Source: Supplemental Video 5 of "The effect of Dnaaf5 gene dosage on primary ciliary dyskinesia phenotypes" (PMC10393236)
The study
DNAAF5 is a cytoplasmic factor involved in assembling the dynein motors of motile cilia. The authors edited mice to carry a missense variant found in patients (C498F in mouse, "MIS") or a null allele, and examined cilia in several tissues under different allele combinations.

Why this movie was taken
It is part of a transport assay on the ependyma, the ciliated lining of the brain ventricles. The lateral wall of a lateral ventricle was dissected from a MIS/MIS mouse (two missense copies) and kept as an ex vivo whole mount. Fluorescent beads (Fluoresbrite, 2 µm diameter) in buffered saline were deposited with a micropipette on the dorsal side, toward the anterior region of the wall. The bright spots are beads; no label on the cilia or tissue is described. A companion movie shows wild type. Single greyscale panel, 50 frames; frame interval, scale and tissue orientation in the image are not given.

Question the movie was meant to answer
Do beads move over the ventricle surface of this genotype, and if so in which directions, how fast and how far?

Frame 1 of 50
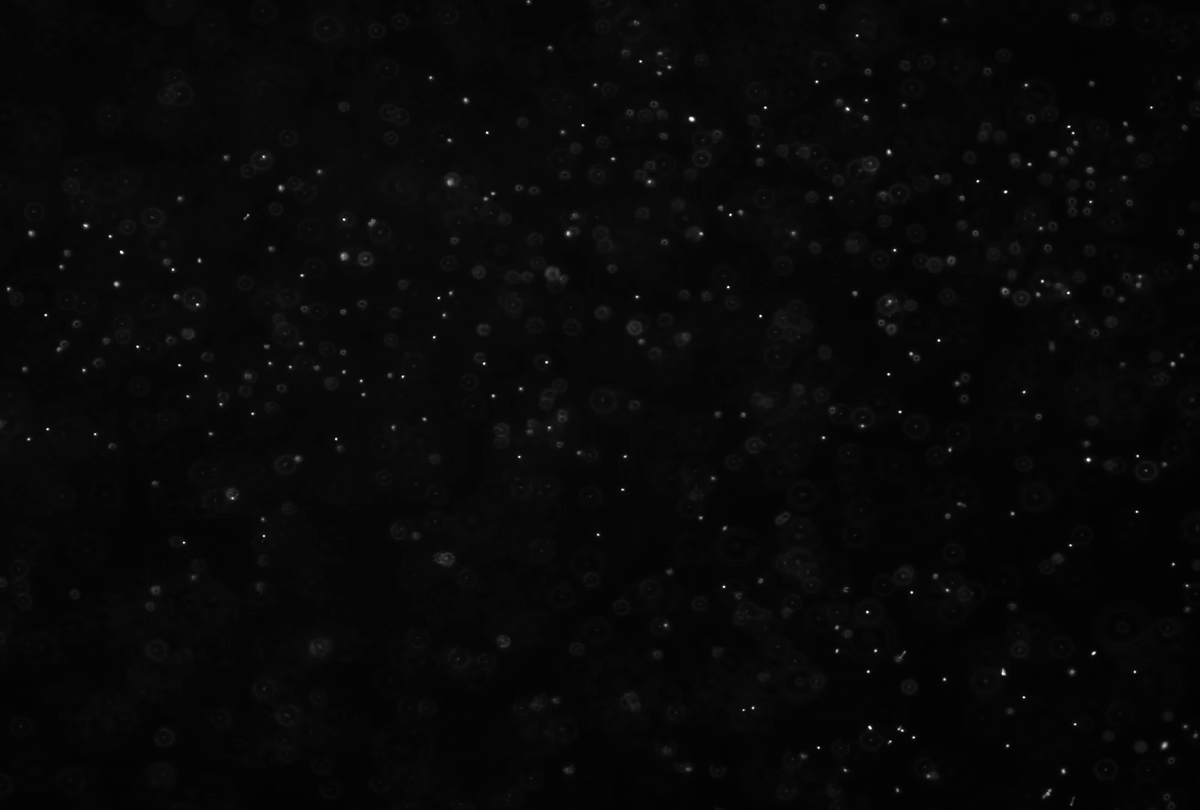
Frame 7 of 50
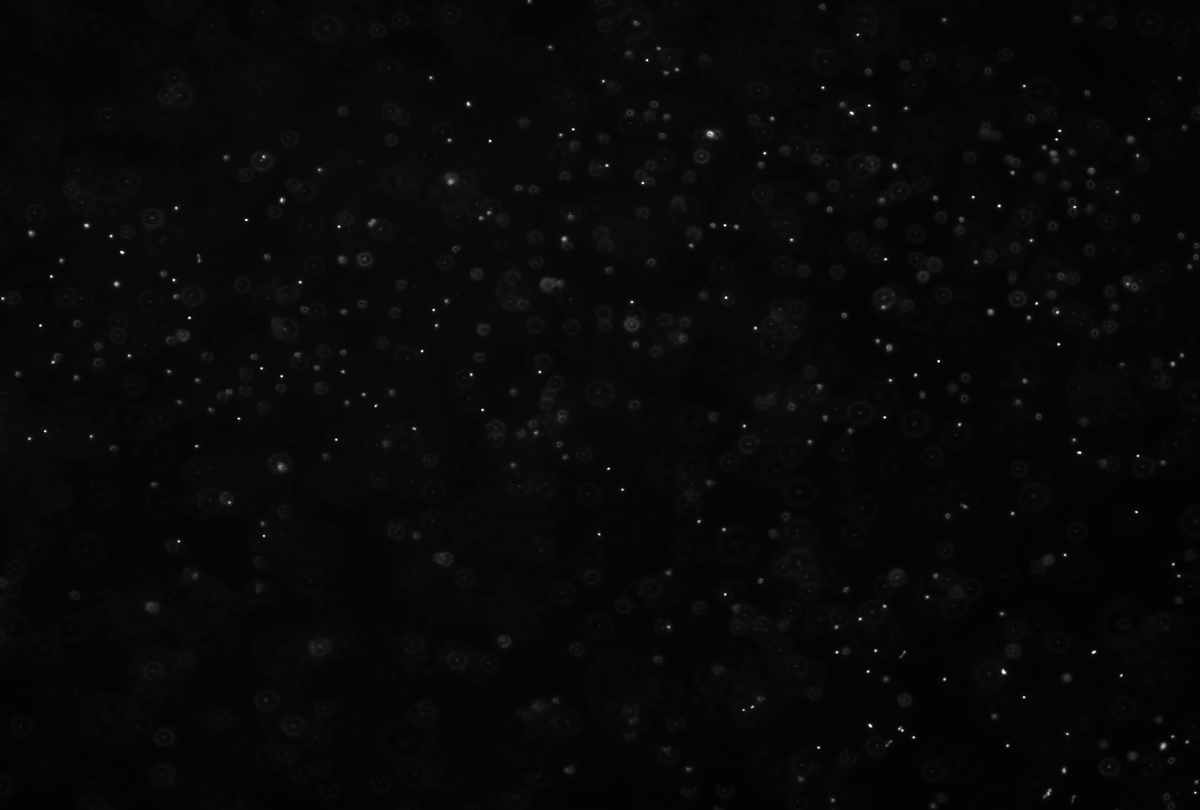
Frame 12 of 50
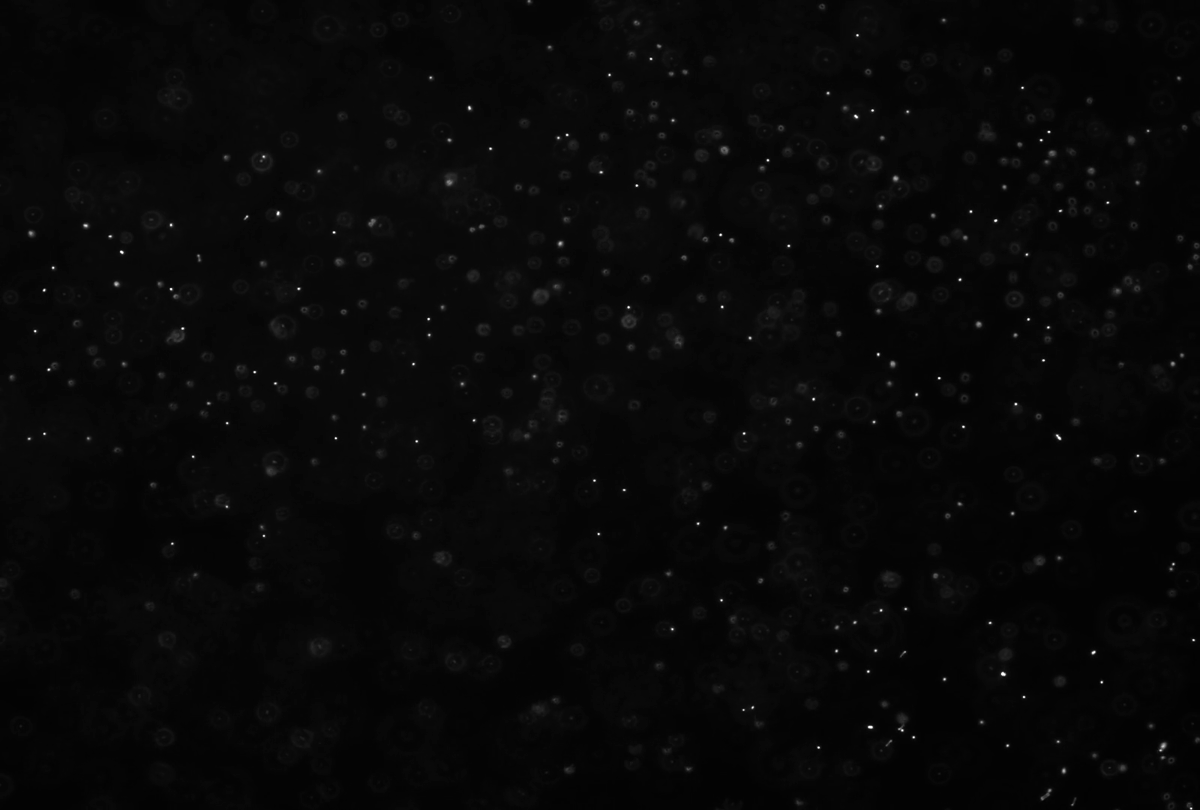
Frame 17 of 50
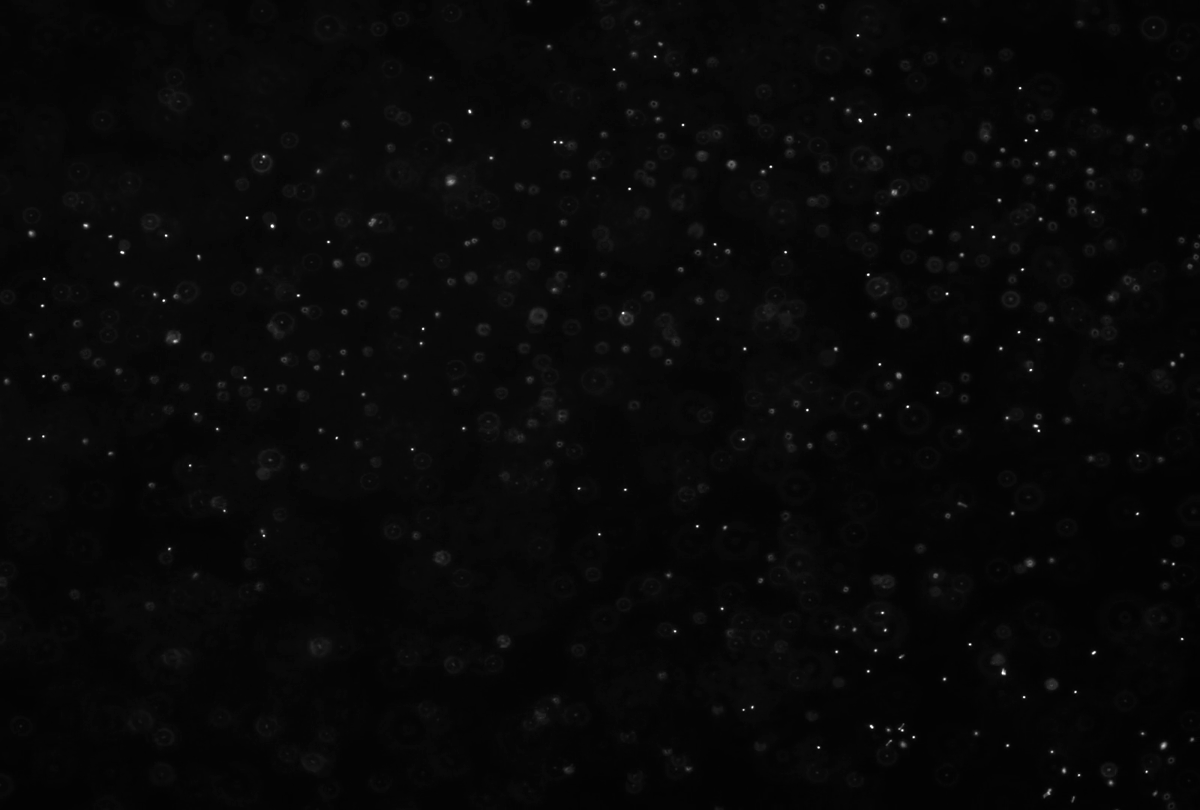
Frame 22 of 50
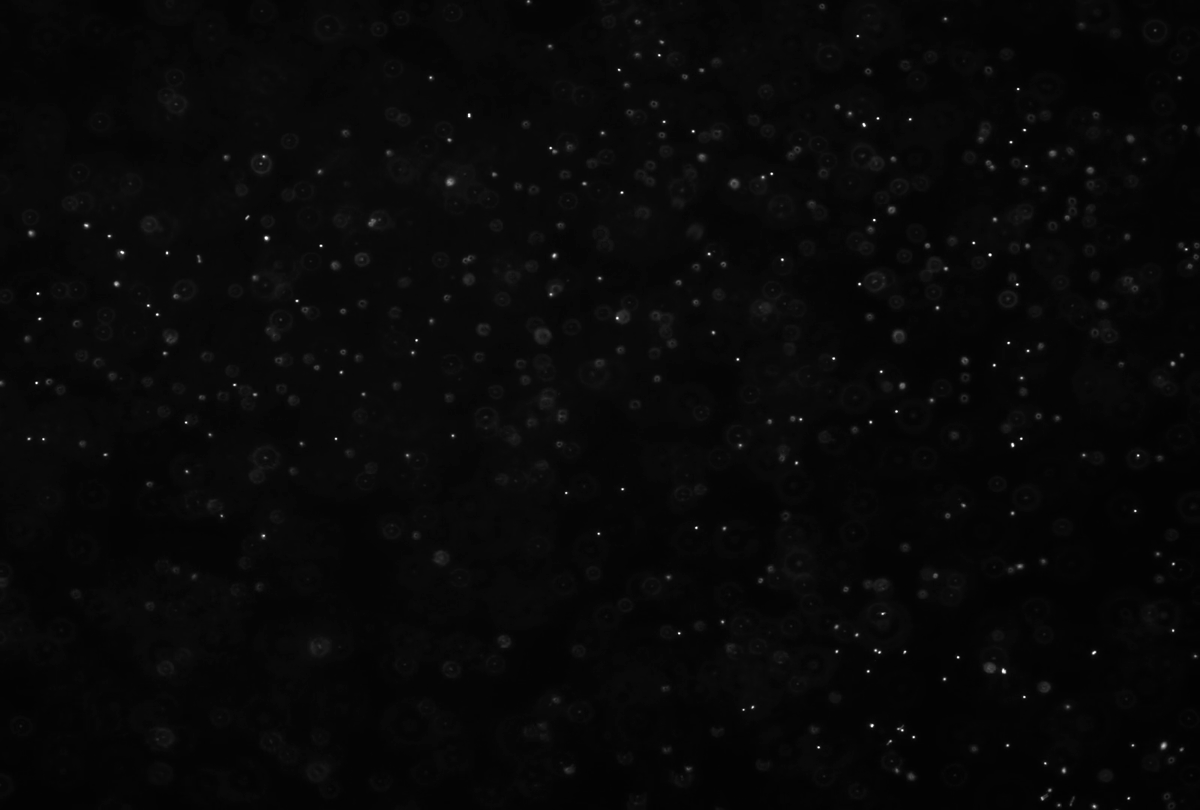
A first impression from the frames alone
Speed appears non-monotonic with defocus: moderately blurred beads outrun both sharp beads and large rings. Seen: at least two moderately blurred beads go roughly twice as far per frame as sharp stream beads close by, while the largest rings barely advance. Inference: the fastest fluid may lie in a layer away from the focal plane, with slower fluid in focus and very slow fluid far from it. Flow driven by a ciliated wall is expected to peak near the cilia tips and fall off with distance, so the position of this layer relative to the wall could separate ciliary pumping from bath flow. The wall's depth here is unknown, and the sign of defocus is not given.

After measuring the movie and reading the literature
Blurred beads usually lag; a few outrun
A few slightly blurred beads really do outrun sharp beads beside them, but most blurred beads are slower, and the most blurred ones mostly drift across the main stream, as fluid far from a pumping surface might.

Cilia should drag fluid fastest just above their tips. Blur carries information on a bead's depth, so the first reader's idea, that moderately blurred beads outrun both sharp beads and large rings, could place the fast layer.

Seen. Tracking beads of all blur sizes shows that the outrunning beads exist: several run alongside slower sharp beads in the same direction, for example 5.0 against 2.3 and 3.9 against 1.8 px/frame. They are a minority. Of 92 moderately blurred tracks near moving sharp beads, 20% were faster and 9 exceeded 1.7 times; the median ratio was 0.53. Large rings were slowest (0.42). Speed therefore falls with blur on average, and the proposed peak is not a general rule.

Also seen: large rings turn. In the upper field 62 of 72 tracks of strongly defocused dot rings ran more than 45 degrees off the neighbouring sharp beads, and 47 of 72 more than 90 degrees, in all three thirds of the field.

Not settled. Dark-centred donuts appeared faster than dotted rings of the same radius (0.95 against 0.43 of sharp speed), which would fit opposite sides of focus. But synthetic beads with exposure smear show that the label depends on speed: dotted rings were labelled as such in 8 of 20 at rest and 0 of 20 at 3 px/frame. Direct pairing gave only 1.17 times, 30 of 47, p=0.07. Beads seen both sharp and as donuts were not faster as donuts (13 of 33). Stuck beads do not place the wall cleanly: 39 of 49 donut tracks are immobile here, but jitter shows adherent sharp beads too, and in wild type immobile beads are more often dotted rings. Sign of defocus and wall height need a z-stack.

The likeliest cause, inferred, is a ciliary layer near focus over an uneven wall, with slower, recirculating or drifting fluid beyond. Bath flow cannot be excluded. Five of five beads that became dotted rings were slower as rings, in keeping with this.

Wild type. Off-focus beads are slower there also, but outrunning donuts (1 of 53) and turns (2 of 42) are nearly absent. One movie per genotype allows no genotype claim.

Source and literature. Figure 3 and the supplement show pooled 2D tracks, from a detector tuned to take at least 80% of beads; focus is never mentioned. Decay of bead speed with height above cilia is known from nasal cells (PMC5510807). What remains new is a modest, uncalibrated case on a mutant ventricle.

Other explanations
1. Lateral fast and slow lanes explain the outrunning beads. For: a ratio that depends on search radius (0.95 at 30 px, 0.65 at 45 px). Against: passes at <20 deg at the same place. About 25%, at least as a contributor.
2. Genuine peak on one side of focus, as the reader inferred. For: (928,272) and the upper band. Against: population trend, 13 of 33 same-bead test. About 20%.
3. Bath flow or chamber drift moves the large rings. For: they run across the stream. Against: many directions across the field, adherent beads stay put. Cannot be separated from recirculation here; about 20%.
4. Label and tracking bias. For: a check shows it for the A/B split. Against for the main result: the pooled size trend does not use the label, and (F) beads are slow too (0.49). It may explain much of the A/B contrast; under 5% for the size trend.
5. Effect of the missense allele: untestable with one movie per genotype.

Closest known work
Nearest opened: PMC5510807 (relevant passages). Same: bead speed above living cilia falls with height, essentially parabolic. Differs: human nasal cells, height seen directly, no turning reported in the passages read. Left as new: on a mouse MIS/MIS ventricular wall, most strongly defocused beads move across the in-focus stream (62 of 72); depth uncalibrated.
PMC12779159 (passages): simulation with speed near zero at the cell surface, peak near cilia tips, swirls and vertical mixing. Not tissue.
PMC11870595 (passages): mosaic of bead flows on the mouse lateral wall; no depth resolution in the passages read.
PMC7017332 (passages): near-wall cilia flow in the third ventricle; cites Siyahhan 2014, PMC3973363, not available.
Seen in searches only: PMC12344991, PMC10924229, PMC4980428.

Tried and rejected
Through-focus centre-darkness test on 101 tracks: no power, values near 1 for every class. A/B split as proof of sign of defocus: downgraded after the synthetic control. Immobile donuts as proof of the wall side: downgraded, since sharp beads are at least as often adherent and wild type shows the reverse. First symmetry filter lost many large rings; a check returned nothing.

